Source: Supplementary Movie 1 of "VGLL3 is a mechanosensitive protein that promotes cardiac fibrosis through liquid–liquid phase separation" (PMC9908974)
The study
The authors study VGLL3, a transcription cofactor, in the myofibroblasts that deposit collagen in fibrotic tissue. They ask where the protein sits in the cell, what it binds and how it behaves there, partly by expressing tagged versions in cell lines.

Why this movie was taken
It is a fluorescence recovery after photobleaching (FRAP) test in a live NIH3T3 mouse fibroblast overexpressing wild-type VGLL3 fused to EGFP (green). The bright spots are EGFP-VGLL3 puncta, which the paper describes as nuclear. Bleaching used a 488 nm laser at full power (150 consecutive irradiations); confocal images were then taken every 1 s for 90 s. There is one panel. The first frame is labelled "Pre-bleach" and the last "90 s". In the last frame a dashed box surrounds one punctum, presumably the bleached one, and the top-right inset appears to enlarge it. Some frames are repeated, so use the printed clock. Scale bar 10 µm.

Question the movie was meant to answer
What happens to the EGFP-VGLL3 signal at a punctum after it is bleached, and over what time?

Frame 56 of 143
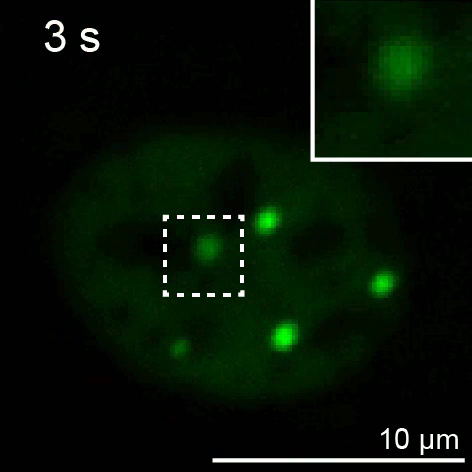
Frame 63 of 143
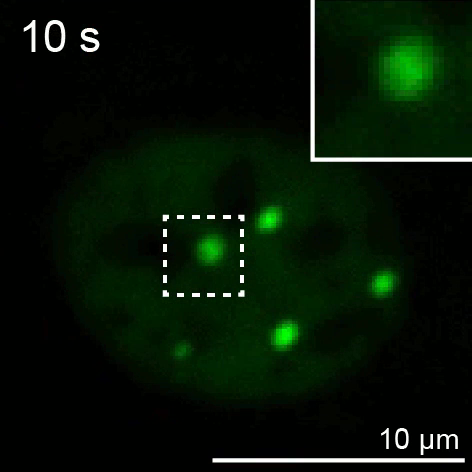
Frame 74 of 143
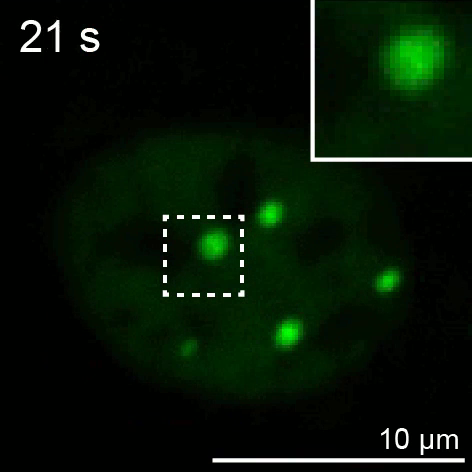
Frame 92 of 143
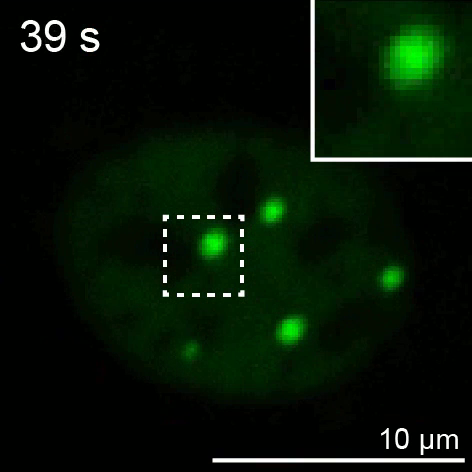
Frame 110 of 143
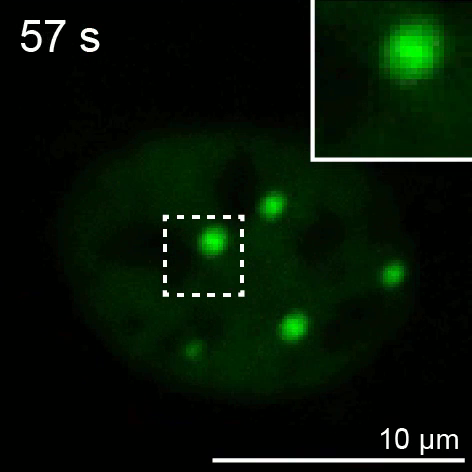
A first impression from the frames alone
The faint punctum drifts steadily on its own course, so the nuclear interior does not move as one piece. Seen: from 0 to 90 s the faint body creeps progressively in one direction by about 1 µm, while the bright puncta move about 0.6-1 µm on a clearly different heading. Its distance from the bleached punctum grows from about 3.9 to 4.7 µm, while its distances to the outermost and large lower puncta barely change. The line from the faint body to the large lower one turns by well over 10 degrees, but the line from the bleached punctum to its nearest neighbour turns by only about 2 degrees. Known: confined chromatin jiggling is usually not directed for this long, and whole-nucleus rotation preserves all distances. Inference: either a nuclear region shears or flows past its neighbour, or the nucleus rolls and the faint body, dim because it lies at another depth, shows parallax. The steady course argues against localisation noise.

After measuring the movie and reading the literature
Faint spot mostly rides its turning nucleus
In this one cell the faint spot's one-micrometre drift is mostly the whole nucleus turning by about six degrees, leaving about 0.2 micrometres unexplained, less than for three of the four bright spots.

What could not be tested comes first: there is one cell, no z-stack, no unbleached or fixed control, and no second movie. Causes are therefore inferred.

A nucleus in a cultured fibroblast can turn. If it does, bodies on different sides travel in different directions, and most of this finding is that.

The drift is real. Tracking in 91 distinct frames moves the faint punctum 0.94 µm right and 0.23 µm down, with jitter below 0.05 µm, while the four bright puncta go right and up. Two of the reader's numbers need correcting: its distance to the bleached punctum grows by 0.49 µm, and the line from bleached punctum to neighbour turns 4.9 degrees, not 2. Steadiness is not special: three of four bright puncta are as direct.

The key test leaves out all five puncta. The masked nucleoplasm turns 5.9 degrees (95% range 4.7-6.6), the outline axis about 6, and all ten lines between puncta turn the same way. A synthetic turn was recovered. The rotation predicts the faint punctum to 0.20 µm over 10-88 s, where a stationary one would miss by 0.58, and one given the large lower punctum's motion by 0.78. In the second half the error is 0.04 µm. Over the whole run its residual is below those of three of four bright puncta.

Not everything agrees. In the first half the rotation predicts the faint punctum poorly, leaving 0.18 µm, no better than two of the bright ones. Judged by puncta alone, it has the largest residual, 0.37 µm. Residual sizes also depend on which part of the nucleus is the reference. So a small private movement early on is not excluded, but the micrometre-long independent course is.

A smaller part of the claim survives. A planar turn preserves distance, yet one grew by half a micrometre, and three puncta end 0.38-0.48 µm off the rotated nucleoplasm. A rigid body tilting about 15 degrees fits all five tracks to 0.035 µm, but that model is flexible, and independent drifts pass the same rank test. Tilt and internal strain remain open. The reader's idea that the faint body is dim through defocus is not favoured, as it has the narrowest spot.

In the text passages, Fig. 4f and supplements searched, the paper reports only recovery. The nearest paper opened, PMC3068931, already describes uneven motion of nuclear foci. Nuclear rotation itself is, from general knowledge, ordinary.

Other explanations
1. F moves independently. For: puncta-only fits single F out (0.37 and 0.70 µm); a 0.18 µm residual by 47 s. Against: F's residual is below A's, B's and D's over 10-88 s (F smaller in 100, 100 and 98% of bootstraps), though not below C's (5%); in the second half it is 0.04 µm. F given D's displacement would have been detected (0.78 µm). About 8%.

2. Roll with parallax, for the leftovers. For: a rigid 3D model with depths within ±0.5 µm fits five tracks to 0.035 µm rms at 15.5 degrees tilt, within ±1 µm to 0.024 µm at 26 degrees, so the reader's stated refuter is met, weakly. Against: the model is flexible; the fourth singular value, 0.219, exceeds the planar-rotation-plus-noise 95% level of 0.093; independent drifts give the same ratio (0.36 against 0.37, P 0.53). Widths hold and C and D dim only 14-20%. F has the narrowest spot (0.25-0.27 µm), so dim-because-defocused is not favoured. About 50%.

3. Internal strain. For: A, B and D sit 0.38-0.48 µm from the rotated nucleoplasm; the dark patch by F (N3) misses the rigid fit by 0.68 µm. Against: N3's fit is unstable; the size and ranking depend on the reference (left-half registration gives D 0.11, F 0.17, B 0.28, A 0.34, C 0.43). About 35%.

4. Stage drift or noise. Rejected: drift cannot turn an outline; jitter 0.02-0.05 µm.

5. Bleach-induced movement. Untested; the turn is larger after 47 s (-4.1) than before (-2.0 degrees), which does not exclude it.

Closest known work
Nearest opened: PMC3068931 (passages), FRAP plus trajectories of HP1beta, BMI1 and TRF1 foci, with heterogeneous movement of foci that differs between central and peripheral ones. Same: foci in one nucleus move differently. Differs: other proteins; no passage on whole-nucleus rotation was found. Left as new: only that VGLL3 condensates in one cell show such motion.
PMC3471959 (passages): forces on beads in the nucleus; added particles.
PMC10786458 (abstract a check, one passage): laser heating shifts chromatin by more than 1 µm with area and lamina unchanged; here the outline itself turns.
PMC10022681 (abstract; opened for 'rotation', no match): coherent chromatin motion.
PMC9424315 (abstract only): cytoplasmic forces move condensates in oocytes.
From memory, unverified: nuclear rotation in cultured fibroblasts, including NIH3T3, is long established. My ten searches did not retrieve a dedicated paper.

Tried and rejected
First tracking run failed on fit bounds; redone with the dashed box masked. Fits to dark patches N2, N3, NuR and NuLR were unstable and carry little weight. An affine fit barely beat a rigid one on 11 landmarks (rms 0.319 against 0.325 µm); affine registration of the interior left F at 0.27 µm, not better. The 3D rank test did not discriminate. Excluding 2.8 µm around the bleach hardly changed rotation or F's residual. My first wording, that F follows the nucleus better than three of four bright puncta, holds over 10-88 s only; in 10-47 s D does as well or better and C equals F.

